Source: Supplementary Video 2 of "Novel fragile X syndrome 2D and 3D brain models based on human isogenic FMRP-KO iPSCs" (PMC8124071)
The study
The authors use CRISPR/Cas9 to knock out FMR1, the gene silenced in fragile X syndrome, in a male human iPSC line. They compare flat (2D) cortical cultures and brain organoids made from the knock-out (FMRP-KO) and parental (FMRP-WT) cells.

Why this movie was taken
It is one of two example recordings of spontaneous calcium activity in 2D cortical cultures at about day 70 of differentiation, which contain neurons, glia and differentiating cells. The caption does not give the genotype; Videos 1 and 2 are probably one WT and one KO field, so this may be FMRP-KO, but that is unsure. Cells are loaded with Fluo-4 (grey, brighter when intracellular calcium rises). No stimulus is described for these recordings. Single panel, widefield fluorescence, 10x objective, room temperature, sampled at 4 Hz for 5 min; the 1200 frames fit this. The text gives a field of about 260 × 200 µm; no scale bar or clock is visible.

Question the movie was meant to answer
Do cells in the culture show spontaneous calcium changes, and if so, in which cells, how often, how fast and how coordinated?

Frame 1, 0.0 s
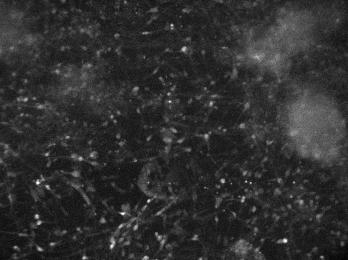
This culture is a day-70 human cortical network in which neurons, glia and still-differentiating cells have grown together from iPSCs. Small compact somata, some drawn out into a process, lie scattered among thin neurites, and several elongated cells or processes run together as a bundle beside a faint, curved cell mass. The broad hazy domes are probably cell clusters piled above the focal plane, so their glow sums many cells.

Resting cells hold cytosolic calcium near 100 nM by pumping it out or into the ER. In neurons, action potentials open voltage-gated channels and calcium jumps within a fraction of a second, then decays over seconds. Glia and progenitors more often release calcium from the ER through IP3 receptors, giving slower rises that can spread through gap junctions or ATP. FMRP restrains translation of many synaptic and channel-related mRNAs, so its loss could alter this activity; the genotype here is uncertain. At 4 Hz, single spikes will not be resolved.

Most cells now show dim to moderate Fluo-4 signal, with a few bright somata. Because Fluo-4 is not ratiometric, those could be active, heavily loaded or dying cells; only change over time will separate them. Shape alone does not identify cell type.

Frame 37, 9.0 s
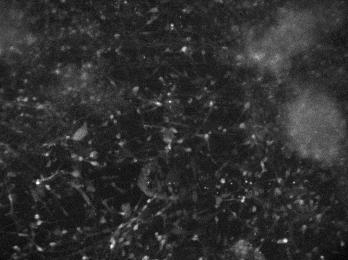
Individual cells are raising calcium spontaneously, each on its own schedule, with no network-wide burst. In the cell group at lower left, a spindle-shaped cell begins to brighten by 1.5 s, peaks near 3-4 s and is fading by 7.5 s. A small soma above it flickers at 1.5 s and has lost about half its rise by 3 s. A brief flicker would fit spike-driven calcium entry, while the multi-second events could be either burst firing or ER release; in striatal slices neurons as well as astrocytes make slow, spike-independent ER events [PMC3893197].

A compact cell under the central cluster rises by 3 s, and its calcium then travels out along a thin process that curls around the cluster, reaching farther points at about 5, 6 and 8 s. Spikes would fill that process in milliseconds, so a front this slow points to ER release that regenerates along the cell.

At 9.0 s a broad, angular cell that was at baseline half a second earlier fills with signal; a spindle cell nearer the centre rises from about 7.5 s. The broad cell's size and flat outline suggest glia or a progenitor, but shape cannot prove it.

Many of the brightest compact spots barely change, so their brightness probably reflects dye loading or poor health rather than activity. The domes stay steady too, although summed haze could hide single-cell events.

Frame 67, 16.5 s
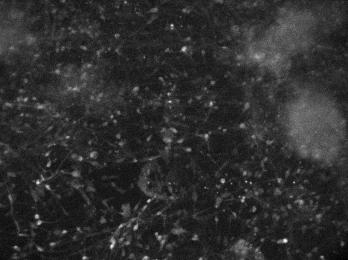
The culture is still signalling cell by cell. A previously dim cell to the right of the elongated bundle produces the strongest event so far: it goes from near-baseline at 10.3 s to brightest in the field at 11.5 s, then dims over several seconds, leaving a faint outline at 16.5 s. This sharp rise and slow decay fit a burst of spikes opening calcium channels, followed by pumping and buffering, which are slower at room temperature. A large ER release cannot be excluded. A small lobe beside it lights too, either its own process or a neighbour, but no wave spreads outward.

The broad angular cell loses most of its signal by 12.8 s, so its rise was a reversible transient, not dye loading or death. The slender central spindle cell recovers more slowly: it still holds over half its rise at 11.5 s and nears baseline only by about 15 s. Here the broad cell is therefore the faster one, so slow decay is not a mark of glia.

By 15.3 s, a thin process above the curved mass brightens, and so does a spot within the upper-left haze. That slightly amends my earlier note: the hazy clusters do contain active cells.

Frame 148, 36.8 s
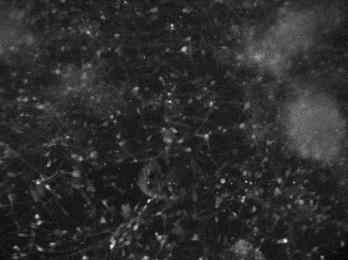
Activity stays asynchronous, but some cells now fire again. The cell beside the elongated bundle jumps within half a second to be again the brightest in the field at 26.6 s and is nearly dark by 30.1 s, about 15 s after its first event. Its small lobe lights with it both times, so the two are probably one cell. A small spindle cell touching it rises about a second earlier, possibly a local trigger. Repeated large transients with full recovery argue against dye leakage or death and fit intermittent burst firing, though cyclic ER release is possible.

Above the curved mass, a bipolar soma flashes near 22-23 s and calcium then moves out along its fine upper branch, whose tip lights 2-3 s later. That is far too slow for a spike and suggests ER release spreading inside one cell. The process farther along is probably another cell: since 15.5 s it has brightened about every 7.5 s (15.5, 23 and 30.6 s), while the soma fired once.

Slower events contrast with these: a tapered cell left of the bundle climbs from about 20 s, peaks near 31 s and is still fading, while a cell with a long process near the left edge stays raised throughout. Such slow kinetics suggest store release, in whichever cell type.

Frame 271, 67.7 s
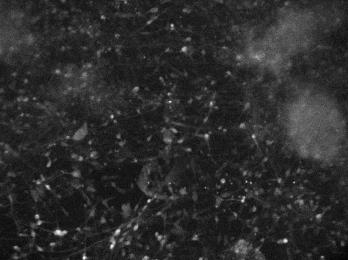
The culture keeps signalling in scattered single cells, now with several broad, probably non-neuronal cells taking part. A rounded cell in the central cluster jumps from baseline to the brightest in the field within half a second at 39.0 s and has lost most of its added calcium by 44 s.

The wide, flat cell at left, the angular cell that filled at 9 s, fires twice: fully at 54.0 s, draining through 57.4 s to near baseline by 62.7 s, then again, slightly smaller, at 67.7 s. Full transients 14 s apart would fit repeated IP3-driven ER release in glia or a progenitor, though its half-second upstroke leaves a calcium spike through membrane channels possible. Another broad cell, against the curved mass, rises by 57.4 s and fades over 10 s.

At lower left, a lobed soma rises near 40-43 s, while its angular neighbour rises then and peaks nearer 46 s. This lag could reflect local coupling through gap junctions or ATP, but one pair could also coincide by chance.

Slower events continue: a spindle cell left of the bundle, lit along its process at 57.4 s, has faded by 67.7 s. A compact pair at lower left and a bundle cell are bright at 67.7 s, far apart, so synchrony is unproven.

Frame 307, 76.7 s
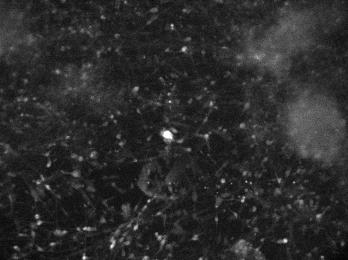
The culture still fires cell by cell, and the rounded cell in the central cluster repeats its very large, abrupt transient. At baseline through 75.2 s, it is the brightest in the field by 76.7 s, about 37 s after its event near 39 s and about as large, while its immediate neighbours barely change. The upstroke takes no more than about half a second. A jump this fast and confined would fit a spike burst opening calcium channels, though a large ER release could also do it, and full recovery after the first event argues against a dying cell.

The wide, flat cell at left loses roughly half its signal within about 1.5 s and is nearly invisible by 73.7 s. Pumps and ER reuptake therefore clear its calcium quickly, so speed of decay alone does not separate glia from neurons here.

At lower left, the compact pair fades by 72.2 s as a row of elongated cells or segments beside it rises, peaking near 73.7-75.2 s. This handover could be local coupling or chance. The bright bundle cell has also dimmed.

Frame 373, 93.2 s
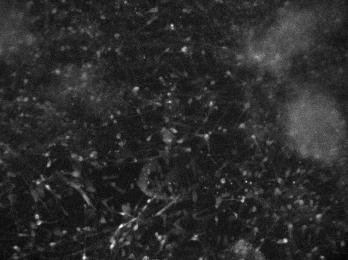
The large central transient was reversible again: the rounded cell loses most of its added signal by 79.4 s and is close to baseline by 82.2 s, so pumps and ER reuptake still work there. Its neighbours do not follow. The broad, flat cell at left fires once more near 78.7 s, about 10 s after its last event.

Activity then shifts to elongated cells, and several carry calcium waves. A straight process beside the bundle lights first at its lower end near 84 s, and the front creeps along it toward the curved mass, arriving near 91 s. In an elongated cell farther left, a front runs from its upper to its lower end between about 89 and 92 s. In part of the bundle, a branch point lights at 91 s and both arms fill outward within about 1.5 s, one of them ending at the spot beside the angular cell. Fronts taking seconds to cross one cell are thousands of times slower than spikes and fit ER release that regenerates from point to point, perhaps in glial or progenitor fibres, though neurites cannot be excluded.

The thin process above the curved mass is raised near 78-79 s, dims, and rises again at 87.7 s, so it signals repeatedly.

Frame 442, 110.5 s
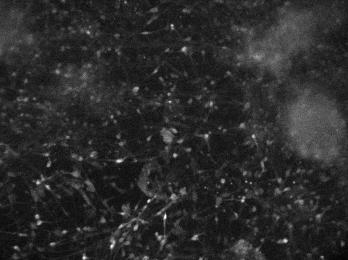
Several slender, neuron-like cells fire close together late in this interval, but probably by coincidence. Between 104.8 and 107.8 s, a bipolar soma above the curved mass, a spindle soma with a long tail right of the bundle, a compact round cell and a spindle cell farther up all brighten. With over 150 active spots each firing on its own schedule, the busiest second would bring about eight peaks together by chance; here only five coincide, so shared synaptic drive is not needed. The bipolar soma takes about 3 s to rise, with calcium starting into its thin processes, a build-up that suits ER release, or prolonged firing, better than a single burst.

An elongated cell right of the curved mass is raised at 96.2 s, low at 99.0 s and raised again at 101.8 s. Such quick repetition fits intermittent spike bursts or ER oscillations.

Left of the bundle, the elongated cell fades while a broad neighbour builds from about 104 s; that neighbour also rose near 46 s without it, so coupling is doubtful. The straight process brightens again near 100 s and then stays raised. Cells at its upper end rise at 105-109 s, well after its first front arrived, and one also fired near 69 s while the process was quiet, so they are probably independent.

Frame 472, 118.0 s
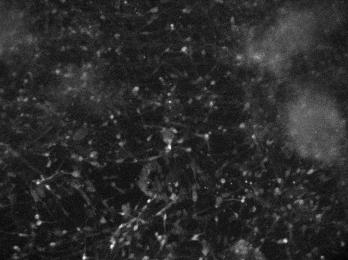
The culture is still signalling cell by cell. The rounded cell in the central cluster fires at 111.3 s, its third large transient, and the broad oval cell at left, the angular cell seen before, goes from baseline at 111.8 s to full at 113.0 s and drains over about 5 s. Both jump faster than the slender cells, so onset speed does not follow shape.

The slender cells recover at different rates: the bipolar soma has lost about 40% of its rise by 113 s, the spindle soma right of the bundle much less. In the bipolar cell, calcium reaches the tip of its fine upper branch near 111 s, about 3.5 s after the soma rose, the second such slow outward wave.

Right of the curved mass, a long process lights at 114.3 s and a swollen cell body below it peaks at 115.3 s. They are probably separate cells: the swollen body fired alone at 95 and 102 s, and the process points toward a soma at its upper end.

The compact cell under the central cluster rises over several seconds to a peak near 118 s, slow enough to suggest ER release. The process above the curved mass brightens near 118 s from its right end leftward while the bipolar soma is dim, so the two are probably different cells.

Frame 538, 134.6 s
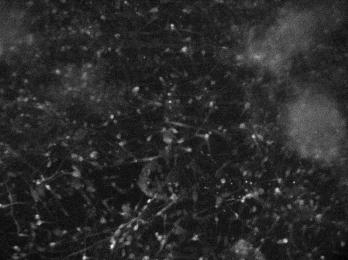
Several cells are now repeating earlier calcium events while the network stays uncoordinated. Beside the bundle, the cell with the small lobe fires its third large transient, brightest in the field at 120.8 s and almost dark by 123.6 s, and the small spindle cell touching it again rises about a second before. Such brief, fully reversible events fit intermittent spike bursts. A spindle soma left of the curved mass, active in the first seconds, is bright again at 120.8 s; its calcium spreads outward along its process over the next 2-3 s and recovers more slowly. Right of the curved mass, the soma at the upper end of the process that lit earlier peaks near 122 s, probably the end of an inward wave in one cell.

The process above the curved mass pulses again near 125, 128 and 133 s, and from 126.3 s a longer elongated body overlapping it lights beneath the bipolar soma, which stays dark. These look like two overlapping cells, one oscillating and one with a longer rise.

The broad oval cell refills near 131 s, about 17.5 s after its last event, and is near baseline by 134.6 s, consistent with repeated IP3-driven release. At 134.6 s, a branched process lights at the left edge, and an elongated cell lights well to the right of the curved mass; distance alone does not rule out a shared input.

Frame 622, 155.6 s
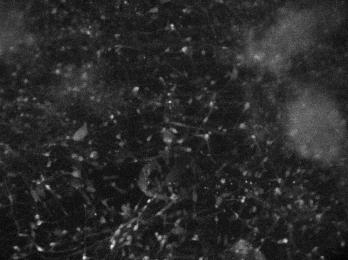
Activity remains asynchronous, and several cells repeat earlier events. The rounded cell in the central cluster jumps again at 137.1 s and is near baseline by 141.6 s. This is its fourth large rise, after gaps of about 37, 34 and 26 s, so it behaves as a loose, quickening repeater. Fast, recoverable jumps still fit spike bursts, but this spacing would also suit an ER store or pacemaker current that recharges between events.

A small elongated cell right of the curved mass also peaks near 138 s, but a broad cell against the mass stays raised until about 145 s, probably through slower store release. Right of the bundle, the small spindle cell peaks near 140 s and its neighbour, the lobed cell, jumps at 144 s, its fourth event. The spindle previously led by about one second and also fired at 104 s without it, so any coupling is loose.

The broad oval cell fires fully at 139.6 s, is still draining at 141.6 s, and fills again at 155.6 s; its events now come about 9 and 16 s apart and are similar in size. Meanwhile, a process right of the central cluster stays raised from about 145 s, and the process above the curved mass recovers its baseline between pulses.

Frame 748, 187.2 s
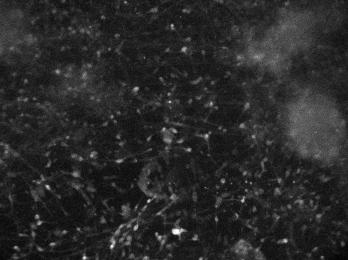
The culture still signals cell by cell, and its fastest cells now repeat on loose rhythms of their own. The broad oval cell empties by 160.9 s, fires near 169 s (smaller), refills at 182.0 s and is low again at 187.2 s. Since 130.8 s its events have come 9-16 s apart, the spacing expected of an ER store that releases through IP3 receptors and then refills, though a slow pacemaker could do the same.

The rounded central-cluster cell makes its fifth large rise at 160.9 s and recovers by 166.2 s, with much smaller rises near 175 and 184 s. The lobed cell beside the bundle fires at 163 s and again at 187.2 s, when it is the brightest in the field; its last four events came 19-25 s apart, more regular than random bursts.

The tapered cell left of the bundle repeats its slow event, lit along its process from 160.9 s and fading over about 15 s.

The bipolar soma above the curved mass is raised at 182.0 s, and by 185-187 s the tip of its fine upper branch is lit, the same slow outward wave as before. The separate process nearby has been silent since about 170 s, so the sequence belongs to the bipolar cell alone.

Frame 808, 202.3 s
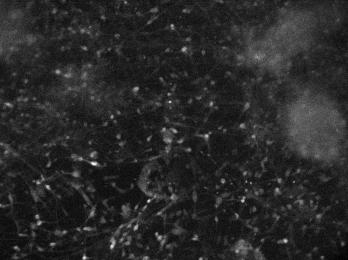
The culture stays asynchronous, and apparent handovers between its slower cells do not hold up well. The lobed cell loses about 70% of its added calcium by 189.7 s and drains smoothly to near baseline by about 195 s, leaving a dim outline but no second cell responding beside it.

The broad oval cell refills near 197 s, about as strongly as before and about 14 s after its last rise.

Left of the bundle, the elongated cell again carries a wave from its upper to its lower end, from about 187 to 191 s, and a cell at its lower end rises by 202.3 s. Gap junctions could link them, but each has also fired without the other, near 93 and 58 s, so chance is as likely. At lower left, the row of elongated cells peaks near 200 s while the compact pair beside it is still quiet, although the pair led last time.

A spindle cell left of the curved mass climbs modestly from 197.2 s, then becomes brightest in the field at 202.3 s with calcium spreading outward along its process. This slow foot and spread fit ER release better than a spike burst. The process above the curved mass resumes pulsing near 203 s after about 30 s of silence, while the bipolar soma stays dim, again as if they were separate cells.

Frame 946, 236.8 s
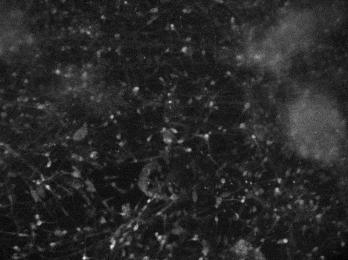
The culture keeps signalling cell by cell, and events look smaller later on, at least partly because the dye is fading. The broad oval cell fires near 207, 223 and 237 s; dim signal at 208.0 and 225.3 s is the flank of such events. Its spacing of 10-16 s and its similar peaks show a steady, loose oscillator rather than a store giving partial releases. The lobed cell also repeats near 209 and 229 s, keeping its roughly 20 s spacing. The process above the curved mass pulses about every 7 s. A compact, already bright soma right of the central cluster, weakly active until now, gives a stronger rise near 234 s.

The bright spindle cell left of the curved mass takes over 10 s to recover, so its calcium is reversible but cleared slowly. The cell below the elongated one left of the bundle also stays raised to 208.0 s and recovers by about 219.5 s.

At 208.0 s, the compact cell under the central cluster and the compact pair at lower left brighten far apart. The central cell recovers by about 214-218 s while the pair fades more slowly. This time the pair peaks about 9 s after the row beside it, reversing the earlier order, so a fixed handover between them is unlikely. From 219.5 s, the broad cell near the elongated one is raised, probably glia or a progenitor.

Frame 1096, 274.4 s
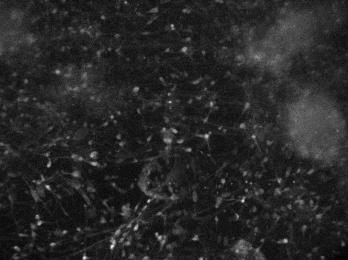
The culture still signals cell by cell, and calcium waves inside single cells explain what looks like a sequence above the curved mass. The bipolar soma, at baseline at 243.1 s, rises near 247 s and peaks by 249.4 s. The elongated cell farther left along the same line peaks near 256 s, but a faint front in its own process had begun moving toward its soma near 243 s, before the bipolar soma rose. The left cell was therefore not triggered by the bipolar one, and the order is coincidence. That cell stays raised at 274.4 s with a second hump.

A branched cell right of the central cluster flashes near 250 s and the tapered cell left of the bundle repeats its slow event near 261 s. The already bright soma just right of the central cluster rises at 247, 257 and, most strongly, 269 s, so at least one steady-looking bright soma is excitable. The lobed cell fires again at 251 s.

The broad oval cell empties by 243.1 s, then fires at 253, 263 and 272 s, about 9-16 s apart, at nearly the same size as before, so its release has not paused. By 274.4 s a broad, faint signal appears inside the mass's curve; the same flat cell signalled near 58 and 138 s, roughly 80 s and more apart.

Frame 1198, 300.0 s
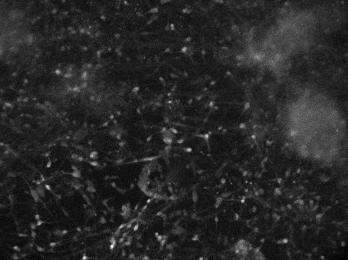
The culture ends as it began, with cells signalling separately and no network-wide burst. Above the curved mass, the bipolar soma and the compact cell under the central cluster rise together and peak near 290 s. Their earlier events fell 8-24 s apart in no fixed order, so this overlap is probably chance. Calcium again moves from the compact cell out along the process curling around the cluster over several seconds.

As both dim, an elongated body in line with the bipolar soma lights near 297 s from its left end, beneath the soma, and the front reaches its right end by 300.0 s. It lit in the same way at 126 s with the soma dark, and did not follow the soma's four earlier events, so it is probably a separate cell with its own slow ER wave. The process overlapping its right end keeps pulsing.

The broad oval cell fires near 281 and 295.7 s and is draining by 300.0 s, consistent with continuing, loosely spaced release. Another broad cell nearby then rises, possibly by local spread, though once is not enough to tell. The bright soma right of the central cluster repeats about every 7 s. Beside the central cluster, a thin process lit at 283.0 s fades over more than 8 s, resembling store release or sustained firing.

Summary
This day-70 culture signals through spontaneous, reversible cytosolic calcium rises, each cell on its own schedule. Two timings stand out. A few cells jump within about half a second and recover in 2-3 s: the broad oval cell at left (19 events from 9 to 296 s, usually 9-17 s apart after 113 s), the rounded central-cluster cell (large events near 39, 77, 111, 137 and 161 s, then small ones) and the lobed cell beside the bundle (12, 27 and 121 s, then about every 20-25 s to 251 s). These fit calcium spikes or abrupt ER release. Most slender cells instead rise over 2-6 s, last 5-15 s and repeat every 40-120 s.

In several slender or elongated cells calcium travels as a slow front: from the bipolar soma to its branch tip in about 3 s, along the straight process in about 6.5 s (84-91 s), and around the central cluster from the compact cell in 7-9 s. Spikes are thousands of times faster, so ER release regenerating along the cell is likely. Pumps and ER reuptake then restore baseline. Activity neither built into a burst nor stopped; peaks shrank over time, at least partly as dye faded.

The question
The movie largely answers it. Spontaneous calcium changes are clear in about 150 spots; the typical spot fired about three times in 5 min, the busiest up to 28 times. Upstrokes ranged from half a second or less to several seconds, and half-decays from about 2 to over 10 s. Compact, slender and broad cells all take part, but neither shape nor speed identifies type: in striatal slices both neurons and astrocytes show slow events that persist in tetrodotoxin and need ER stores [PMC3893197]. Coordination was absent: at most five spots peaked in the same second, fewer than the eight expected by chance, and neighbours more than about two soma widths apart coincided no more than chance. Dissociated human organoid cultures can also be unsynchronised early and synchronise later [PMC6739638]. The paper's other recording also shows no synchrony and less activity in a dimmer field; with genotypes unstated, FMRP's effect cannot be judged.

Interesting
First, the slow fronts inside single, neuron-like cells. They recur in the same cell with the same direction (bipolar branch near 22-25, 107-111 and 182-186 s), so I am fairly sure of the waves, less of the mechanism. Tetrodotoxin should spare them, and SERCA or IP3-receptor block should stop them; in human midbrain stem cells thapsigargin reduced spontaneous transients [PMC5671755].

Second, the broad oval cell is a loose oscillator whose events remain similar in size apart from a slow decline. Whether an ER store or membrane pacemaker sets its timing is a guess; calcium-free medium, L-type channel block and SERCA block, with GFAP or SOX2 staining, would separate these.

Third, over half of the 40 brightest somata show no transient, and several slowly dim, but about a quarter do fire; one beside the central cluster became strongly active after about 230 s. High resting signal is therefore not proof of poor health. A ratiometric dye, a viability stain and a KCl or glutamate challenge would test the silent ones.

